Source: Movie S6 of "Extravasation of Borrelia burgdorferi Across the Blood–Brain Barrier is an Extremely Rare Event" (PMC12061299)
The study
The authors perfuse fluorescent Borrelia burgdorferi (Bb), the Lyme disease bacterium, through 3D microvessels lined with stem cell-derived endothelial cells, either non-tissue-specific (iEC) or brain-specific (iBMEC), and film how the bacteria interact with the vessel wall under flow.

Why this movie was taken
It is a close-up example of Bb in an iEC microvessel, a 150 µm channel in collagen I. No treatment is mentioned. Magenta is CellTracker deep red in the endothelial cells; green is GFP-labelled Bb (strain B31-A3). The endothelial line also carries GFP-tagged ZO-1, a junction protein. Single panel: lumen at the top, extracellular matrix (ECM) at the bottom, flow left to right. The view appears to be the equatorial plane (not stated for this movie). Standard perfusion was 5 × 10^6 Bb per mL at 1 dyne cm−2. The printed clock runs 00:00 to 02:00 (mm:ss) over 121 frames, about 1 s apart. Scale bar 20 µm.

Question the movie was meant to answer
How do bacteria carried by the flow behave at the endothelial surface, and where is any bacterium that interacts with it by the end?

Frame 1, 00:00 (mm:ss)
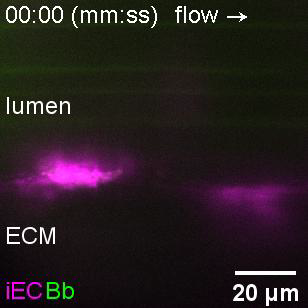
An endothelial monolayer here separates flowing medium from the collagen I matrix, much as a small vessel's lining separates blood from tissue. The cells normally resist shear by anchoring to the matrix and restrict passage by sealing their mutual junctions, where ZO-1 sits. *Borrelia* is a long, thin spirochete driven by flagella enclosed in its periplasm. In other work, its surface adhesins bind host ligands such as fibronectin, letting it catch on endothelium despite flow. The experiment asks whether a passing bacterium merely sweeps by, or touches, holds on, and perhaps reaches the matrix.

At the start, the bacteria appear to be in transit: faint GFP streaks run parallel to flow through the lumen, probably spirochetes travelling far enough during one exposure to blur into lines. At about 1 dyne cm⁻², fluid ten or more micrometres from the wall should move at roughly a millimetre per second, which fits. Along the wall, CellTracker marks one endothelial cell with a thick body, probably around its nucleus, and thin tapering margins; a dimmer cell lies downstream. The weak label between them need not be a gap, since loading and focus vary. No distinct bacterium is visible on the endothelium or in the matrix, and any faint GFP at the cell edge could be ZO-1.

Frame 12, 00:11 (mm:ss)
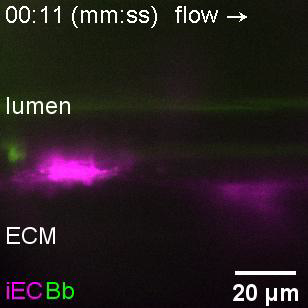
A spirochete has now probably slowed sharply or caught at the vessel wall, while the rest of the population keeps streaming past. At 00:11 a compact GFP body about 5 µm across sits on the luminal side, a few micrometres above the thin upstream margin of the bright endothelial cell, whereas bacteria deeper in the lumen still blur into long streaks. At this shear, fluid 5 µm from the wall should move roughly 500 µm/s, so a freely carried bacterium would also smear; staying compact implies that something is holding it, perhaps an adhesin tether. *Borrelia* is typically 10–20 µm long, so it is probably curled or seen partly end-on. ZO-1 is a less likely source, because the signal lies above the cell. The focal plane shifted in this same second, so the bacterium could have arrived slightly earlier, although no blurred glow preceded it.

A short GFP streak near the same place at 00:02 was gone by 00:03, when a trace at least 27 µm long lay above the downstream cell. If this is one bacterium, flow carried it roughly 90 µm in a second without capture. One frame cannot show how long the new one will hold. None is visible in the matrix.

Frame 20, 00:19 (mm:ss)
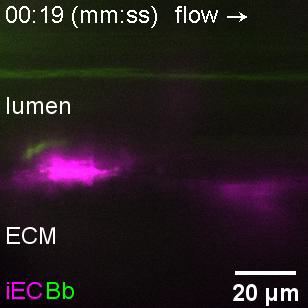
The spirochete is holding on against flow and has swung around what looks like an anchored end. Its wall-facing end stays within about 2 µm from 00:14 to 00:19, while fluid at that height should travel hundreds of micrometres each second. From 00:12 to 00:15 the body rises from that end and bends back upstream, with a fainter part reaching the edge of the field. By 00:16 it is short and dim, as if turning out of the plane, and by 00:17 it trails downstream, arching over the endothelial cell's thick body by 00:18 as a filament of about 14 µm. That changing shape rules out ZO-1 and supports the earlier idea of a curled bacterium.

Shear would push a body tethered at one end downstream, as in the final pose. A free hinge should flip in well under a second, though, so several seconds bent upstream suggest a second contact, perhaps beyond the field edge, or resistance from periplasmic flagellar motion. The bonds are probably adhesins binding the endothelial surface, but they are not visible here. The bacterium remains luminal, with no sign of entry into the matrix, as others keep streaming past.

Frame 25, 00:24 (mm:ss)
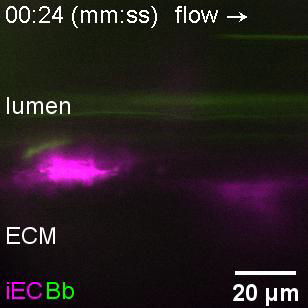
The spirochete has settled into a stable downstream-trailing attachment: its upstream end stays within about 1 µm from 00:19 to 00:24, while the rest arches over the endothelial cell's thick body. Shear would keep a body tethered at one end in this pose, so the bonds near that end have probably carried the drag throughout. The body now spans about 15 µm, although its downstream part is faint.

The bacterium is held but probably not rigid. It shows kinks about 3 µm apart at 00:19 and 00:23 but looks smooth at 00:20 and 00:24. That spacing fits the flat-wave shape that periplasmic flagella impose on *Borrelia*, so the wave may be turning or blurring within exposures, though flow-driven wobble or focus could do the same.

Another bacterium leaves a faint, wavy streak just above the downstream cell at 00:22 and is gone by 00:23, so nearness to the wall alone does not ensure capture. The held one has not entered the matrix.

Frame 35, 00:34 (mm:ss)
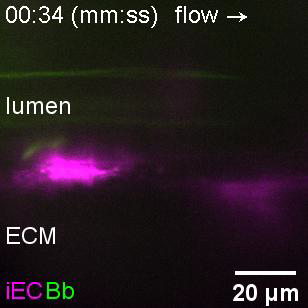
The spirochete is still tethered near its upstream end, and that attachment has now borne the drag for about 20 s. From 00:24 to 00:34 this end shifts by less than about 1 µm, so the bacterium is neither sliding along the endothelium nor crawling visibly. Either its bonds persist, or broken adhesin bonds are replaced before the whole contact fails; the movie cannot separate these.

The rest of the body stays mobile. It is a smooth arch at 00:29 and 00:31, then kinks at 00:32, its downstream tip compact and bright as if curled or turned end-on. By 00:34 it trails again, with a dim middle that probably lies out of focus. Such abrupt, reversible bending fits flagellar activity in a living cell, though flow could also swing a loose tail.

The endothelial cell shows no change in shape around the bacterium, which remains luminal with none visible in the matrix. Others still pass as long streaks.

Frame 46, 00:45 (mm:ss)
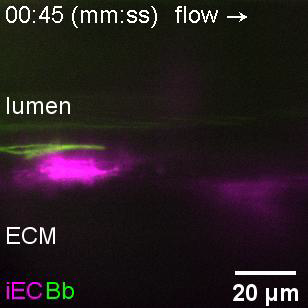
The tethered spirochete has now held for about 30 s, and a second bacterium appears to sweep past within a few micrometres without dislodging it. At 00:45 a bright trace at least 34 µm long, longer than the held body, runs over the endothelial cell from upstream, while the held bacterium's upstream end is still visible beneath it, within about 1 µm of its earlier place. The trace splits into crossing strands, as a wavy body turning while it travels might draw. Its brightness fits slower fluid near the wall and good focus. Whether the newcomer touched or caught cannot be judged from this frame.

Before that, the held body changed shape repeatedly: a smooth arch at 00:36, zigzagged and shortened to about 12 µm at 00:40 and 00:41, then nearly straight at about 15 µm by 00:43. The recurring kinks strengthen the case for flagellar waves, though flow-driven wobble remains possible. The bacterium stays luminal.

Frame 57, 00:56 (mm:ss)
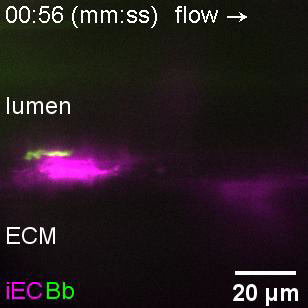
The second spirochete was not captured: by 00:46 its trace already lies above the downstream cell, and by 00:47 it is gone, so the trace at 00:45 was a near-wall pass at roughly 70 µm/s or more. A third bacterium passes at 00:51, drawing a wavy trace that leaves the held body near its free tip and follows the bright cell's surface downstream before vanishing by 00:52. The tether survived both. The held bacterium's upstream end is still within about 1 µm of its earlier place, now more than 40 s after it became fixed, with no visible sliding or crawling.

The free part has since bent down toward the endothelium. Its downstream tip drops about 3 µm between 00:52 and 00:56, leaving the roughly 15 µm body lying flatter over the cell's thick part. The body is smooth at 00:49, zigzagged at 00:52, spread into a broad band at 00:54, as if it swept sideways within one exposure, and sharply kinked at 00:56. Flagellar bending could bring the tip down and give adhesins a chance to form a second contact, but flow could also push it there. The overlap with CellTracker signal may be only out-of-focus glow, so it does not show entry into the cell.

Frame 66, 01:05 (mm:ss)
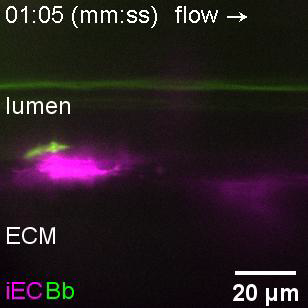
Another spirochete briefly catches at the wall between the two labelled endothelial cells, while the first stays tethered. The newcomer is absent at 00:58. At 00:59 and 01:00 it stands nearly upright, about 14 µm tall with a brighter foot at the wall, shifting only 1–2 µm, and by 01:01 it is gone. Fluid there would carry a free bacterium far across the field in one second, so the foot was probably held by a few short-lived bonds. It most likely detached and was swept away, though a move out of focus is possible; nothing shows entry into the matrix.

The first bacterium's upstream end remains within about 1 µm, now about 50 s after fixing. Its tip lies low and straight at 01:04 but lifts 2–3 µm at 01:02 and again, kinked, at 01:05. The lowering at 00:56 therefore did not form a lasting second contact. Capture seems to depend on bond survival: the same wall gives passes, seconds-long catches and a durable tether.

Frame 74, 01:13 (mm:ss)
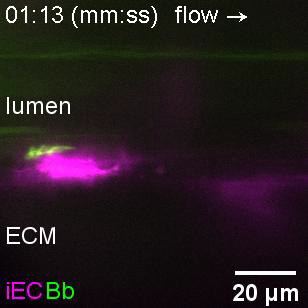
The tethered spirochete is still held, now for nearly a minute, while the strongest bending of its body has shifted toward the anchored end. From 01:05 to 01:13 its upstream end stays within about 1 µm, so the bonds there still carry the drag without visible sliding. At 01:05 the sharpest kink was in the downstream half. By 01:10 the part next to the anchor zigzags at roughly 3 µm spacing while the rest trails straight; it is smooth at 01:12, then broken into several short strands at 01:13.

Flow swinging a loose tail should move the free end most, so kinking beside the anchor strengthens the case for a flagellar wave in a living cell. The strands may be several positions of that wave blurred into one exposure, though bonds that form and break near the anchor could also let this segment flex. If it is swimming, the effort produces no net progress along the wall. The bacterium remains luminal, and others still stream past without catching.

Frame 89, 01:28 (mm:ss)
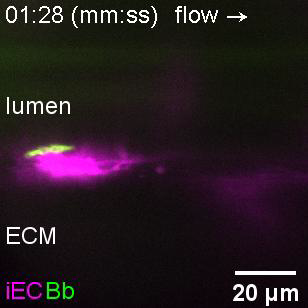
The tethered spirochete now seems to be held more steadily along its length, not only at the upstream anchor. That end stays within about 1 µm from 01:13 to 01:28, extending the hold to about 70 s. The body, still about 15 µm long, follows the top of the endothelial cell, and its free tip rises and falls by only about 1 µm, against 2–3 µm earlier. Additional adhesin contacts along the body could damp the swinging, as could steadier flow; the contacts themselves are unresolved.

The bacterium is probably still active. Its upstream part forks into strands again at 01:18, and by 01:28 the body looks like a chain of small loops. A flat wave rotating within one exposure would draw such a braid, which supports flagellar motion over passive trailing without proving it.

The endothelial cell's downstream margin now resolves into fine branches, probably a focus shift rather than a response to the bacterium, which remains luminal.

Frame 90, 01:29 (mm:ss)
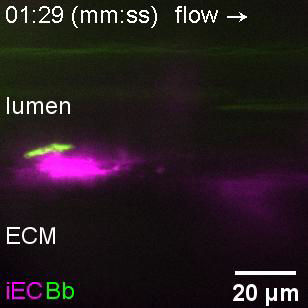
The spirochete's attachment is unchanged, but its body has taken a new shape within one second, so the bacterium is firmly held without being stiff. Its upstream end and free tip both stay within about 1 µm. The chain of small loops at 01:28 has given way to two nearly straight segments, about 9 and 7 µm long, meeting at a shallow bend over the endothelial cell's thick body. Loops that vanish this quickly were probably successive positions of a moving wave blurred into one exposure, not a lasting coil. The steady tip fits the extra contacts along the body suggested earlier, though one second is a weak test.

The endothelial cell's fine downstream branches have faded and its outline has softened, which supports a focus shift over a cell response. Unattached bacteria still streak through the lumen, and the held one remains on the luminal side.

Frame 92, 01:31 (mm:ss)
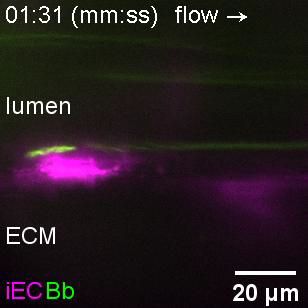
The tethered spirochete keeps its grip while another bacterium is swept past just downstream of its free tip. At 01:31 the newcomer draws a trace more than 70 µm long, starting about 3 µm beyond that tip and running out of the field. Its speed suggests flow is carrying it, and the faint crossing strands near the endothelial cell's downstream margin fit a wavy body turning as it travels. The trace passes close above this thick cell but about 10 µm above the dimmer one, so a cell bulging into the lumen may bring passing bacteria closer to its surface. No capture is visible.

The trace is not a piece of the held bacterium, which still spans about 15 µm. Its two ends stay within about 1 µm, extending the hold to more than 75 s, while the bend at 01:29 becomes a thinner, rippled line at 01:30 and a shallow arch at 01:31. The steady tip still fits added contacts along the body, with enough freedom left for flexing. It remains luminal.

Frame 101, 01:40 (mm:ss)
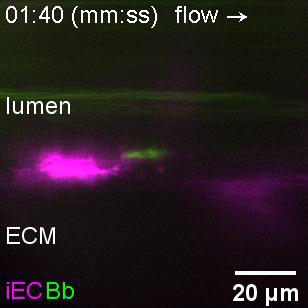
The tether has failed, but the spirochete has not been lost to the flow: it has been dragged along the endothelial surface and has nearly come to rest again. Its upstream end still sits at its old anchor at 01:35, after about 80 s of holding, then has moved about 6 µm downstream by 01:36. It advances another 10–11 µm each second to 01:38, then only about 3 µm by 01:39 and almost none by 01:40, now beside the endothelial cell's fine downstream margin.

Free fluid at this height should carry it tens of times faster, so adhesin bonds are probably breaking and re-forming as it slides. In mouse venules, dragging *Borrelia* adhere along much of their length and take 3–20 s to travel 100 µm (PMC2542414), a range that includes this speed. Swimming may contribute, but movement with the flow favours drag. The body looped at 01:32 and kinked at 01:34, and another bacterium passed within about 5 µm at 01:35, just before release. Flexing or that passage may have helped loosen the anchor, though earlier passes did not and neither cause is shown.

The extra contacts I suggested along the body were evidently not enough to keep it fixed. It remains luminal; dimming by 01:40 may be focus.

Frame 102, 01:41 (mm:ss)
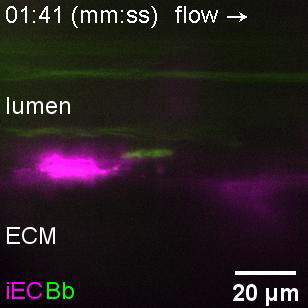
The spirochete's slide has stopped: it appears to have caught again, about 30 µm downstream of its first anchor. Its upstream end has stayed within about 1 µm since 01:39, beside the endothelial cell's fine downstream margin, after moving 10–11 µm per second at its fastest. The free part stays mobile meanwhile: the visible body shortens to about 13 µm at 01:40 and is back to about 16 µm and straighter at 01:41. New adhesin bonds near the upstream end could hold while drag pulls the rest taut again after a bend; flagellar bending alone, or a change of focus, could also produce so small a difference. Two seconds cannot distinguish a lasting tether from a pause between slides.

Another bacterium meanwhile passes about 6 µm above the thick cell body and the held spirochete, drawing a trace of roughly 80 µm. Its crossing strands fit a wavy body turning as flow carries it, with no sign of capture. The held spirochete remains luminal.

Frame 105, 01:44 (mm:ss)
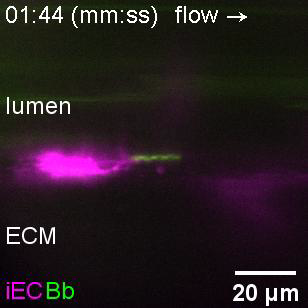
The spirochete has not fully re-anchored: it is now creeping downstream at about 1 µm/s, so the hold near its upstream end lasted only about 3 s, from 01:39 to 01:42. Its free tip advances about 1 µm by 01:42 while the upstream end barely moves. That end then gives way by about 2 µm at 01:43, leaving the whole body about 3 µm farther along by 01:44. This order fits rear adhesin bonds resisting drag, then yielding as others take the load, though steps this small are near the measuring limit. Swimming could also supply such a slow speed.

The body settles about 1 µm closer to the wall and lies straighter, with regular beading about 3 µm apart at 01:44, consistent with the flat wave and better focus. It is probably following the surface as it slopes away from the thick endothelial cell body. The endothelial cell's fine downstream branches, sharper again, reach almost to its upstream end, but contact is unproven. Nothing shows entry into the matrix.

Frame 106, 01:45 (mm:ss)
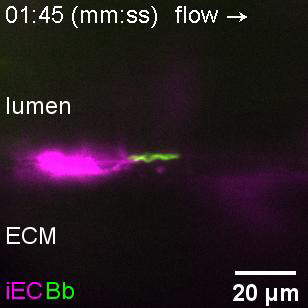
The spirochete's downstream creep has paused, and its body has resumed strong bending while it stays held at the wall. The whole body lies about 0.6 µm farther upstream than at 01:44, with both ends shifted together. Drag cannot push a body against the flow, so a real shift would need flagellar effort or elastic recoil from a bond. At this size, though, it could also be optical, because the endothelial cell's texture changes in the same second as the focus moves.

The straight, beaded line has become a brighter, irregular wave with strands that part and rejoin in its upstream half. This fits a flat wave turning within one exposure and weakens any idea that the bacterium was pressed rigidly along the wall. The upstream end now meets the endothelial cell's fine downstream branches in projection, a plausible site for adhesin bonds, but overlap does not prove attachment or entry. The bacterium remains luminal.

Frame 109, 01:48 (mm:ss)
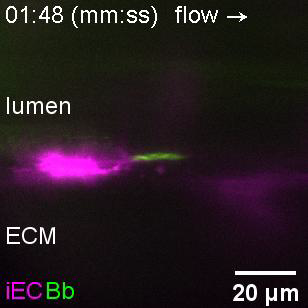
The spirochete has resumed a slow downstream creep, so the pause at 01:45 was brief and no lasting new anchor has formed. Its two ends advance together by about 1 µm between 01:45 and 01:48, about half of it in the last second, while a small CellTracker-labelled speck just beneath it stays put, so the motion is the bacterium's own and not a drifting field. Averaging about 0.4 µm/s, it moves far more slowly than nearby fluid should. Adhesin bonds are probably still breaking and re-forming under drag, though swimming along the wall could supply this speed too.

The body stays about 16 µm long, so it is sliding rather than stretching. Strands still part and rejoin along it at 01:46 and 01:47, as a turning flat wave would draw, then it looks smoother with a blurred tip at 01:48, possibly from focus. Its upstream end is only beginning to leave the endothelial cell's fine branches. Other bacteria streak past uncaptured, and this one remains luminal.

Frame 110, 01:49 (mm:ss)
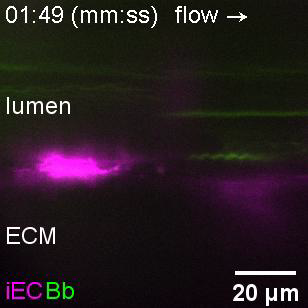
The spirochete has probably broken free of its slow creep and made its largest one-second advance so far. Its old place beside the endothelial cell's fine branches is empty at 01:49, and a dimmer, wavy trace begins about 20 µm downstream at nearly the same height, while the CellTracker speck stays put. The trace is nearly 30 µm long, against a body of about 16 µm, so the bacterium was probably moving during the exposure, its turning wave drawing the ripples.

Several rear bonds probably failed together, leaving too few to resist drag. The bacterium that passed close to this wall at 00:45 covered at least 65 µm in a second, so this one is slower, and brief bonds may still be braking it. The trace lies about 6 µm above the dimmer downstream cell, however, so wall contact is unproven. It could also be a different bacterium, the original having been swept away. Another passes about 14 µm higher as a smooth, faster streak. Neither has entered the matrix.

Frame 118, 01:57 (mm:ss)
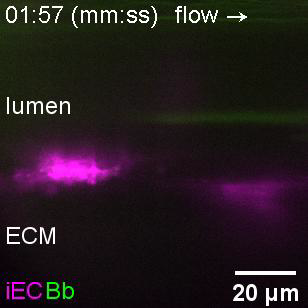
The spirochete has been carried out of view downstream, still on the luminal side, after about 95 s of holding, sliding and creeping along this wall. At 01:50 a short GFP trace lies at the downstream edge of the field, starting about 33 µm beyond the 01:49 trace and about 1 µm lower; by 01:51 it is gone. If this is the same bacterium, as its path suggests, it averaged roughly 30 µm/s, its fastest movement yet. Another spirochete crossing about 8 µm above the thick endothelial cell at 01:50 probably reappears above the dimmer cell at 01:51, at 70 µm/s or more. The first is slower, near the fast end of the dragging seen in mouse venules, where 100 µm takes 3–20 s (PMC2542414). Short-lived adhesin bonds may therefore still be braking it, though slow fluid beside the wall could contribute, and it may catch again downstream.

Others pass higher at 01:56 and 01:57, none captured. Both endothelial cells change texture together at 01:57, which indicates a focus shift rather than a response. No bacterium is visible in the matrix.

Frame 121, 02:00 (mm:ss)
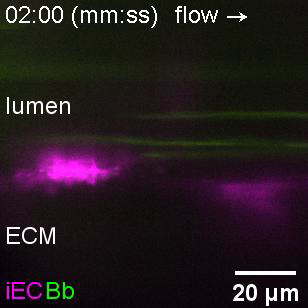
The wall ends the movie without a captured spirochete in view, although bacteria keep passing close to it. At 01:59 one crosses about 3 µm above the thick endothelial cell, drawing a trace of about 75 µm. At 02:00 another trace runs about 4 µm above the cell, then dips by 1–2 µm beyond it, as expected if flow follows the surface down from the bulging cell. A fainter strand lies lower, just downstream; it could be part of that bacterium's turning wave or a second bacterium, and no later frame shows whether it caught.

Such close passes reinforce that proximity alone is not enough: capture probably requires adhesin bonds to form quickly and survive drag. The bacterium held for about 80 s has not reappeared. Its last likely position was luminal, at the downstream edge, and its later fate is unknown. No bacterium is visible in the matrix at the end, so this movie shows prolonged adhesion and release, without visible transmigration.

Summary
An endothelial monolayer separates flowing medium from collagen, and *Borrelia* must resist drag to stay on it. Most spirochetes are simply carried past, as streaks throughout the lumen, including close passes at 00:45, 00:51, 01:31 and 02:00. One appears at the wall at 00:11. From 00:14 its upstream end stays fixed at the upstream side of the bright endothelial cell for about 80 s, while its body first bends upstream, then from 00:17 trails downstream, kinking and straightening. Adhesin bonds probably carry the load and periplasmic flagella probably drive the bending, but neither is visible here. Another spirochete catches for only a second or two, at 00:59–01:00. After 01:35 the anchor gives way: the held bacterium slides at 10–11 µm/s, stops by 01:39, then creeps at about 1 µm/s or less from 01:42, with a pause, until 01:48. It probably jumps about 20 µm by 01:49 and is out of view by 01:51. The endothelial cells show no clear response; their changes in texture fit focus shifts.

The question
Bacteria carried by the flow mostly pass without catching, a few touch briefly, and one holds for over a minute, then slides and leaves. The movie answers the first part clearly for this small stretch of wall: 00:14–01:35 show tethering, 01:36–01:48 sliding and creeping, and 00:45–00:47 a close pass without capture. The second part is answered partly. The bacterium stays luminal while it can be followed and was last probably seen at the downstream edge at 01:50, but its identity after the 01:49 jump is inferred and its later fate is unknown. None is visible in the matrix at 02:00. One optical plane and two minutes cannot exclude transmigration elsewhere or later.

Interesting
1. The anchored spirochete keeps bending, sometimes with kinks about 3 µm apart beside its anchor (01:10). Flagellar rotation may load or peel its bonds. I am moderately confident that it is active motion. Faster imaging, comparing motile with non-motile but adhesin-competent bacteria at the same flow, would test this.

2. Release passes through sliding, a stop, creeping and a probable jump. This could reflect bonds failing and re-forming in turn, letting a bacterium explore the wall; the sliding speeds match dragging in mouse venules (PMC2542414). A bacterium passed within about 5 µm at 01:35, just before release, but earlier passes had no such effect. I am fairly sure of the changing speed, but not of its cause, since swimming could contribute. Stepping the shear and comparing adhesin mutants, such as strains lacking the fibronectin-binding BBK32, would help.

3. The long hold began at the upstream side of a thick cell, and slowing occurred near its fine downstream margin. Local relief or junctional ligands might favour capture; in mouse venules, stationary adhesions occur chiefly at junctions (PMC2542414). Confidence is low: this is one bacterium. Mapping many capture sites in 3D against cell height, ZO-1 and fibronectin would test it.

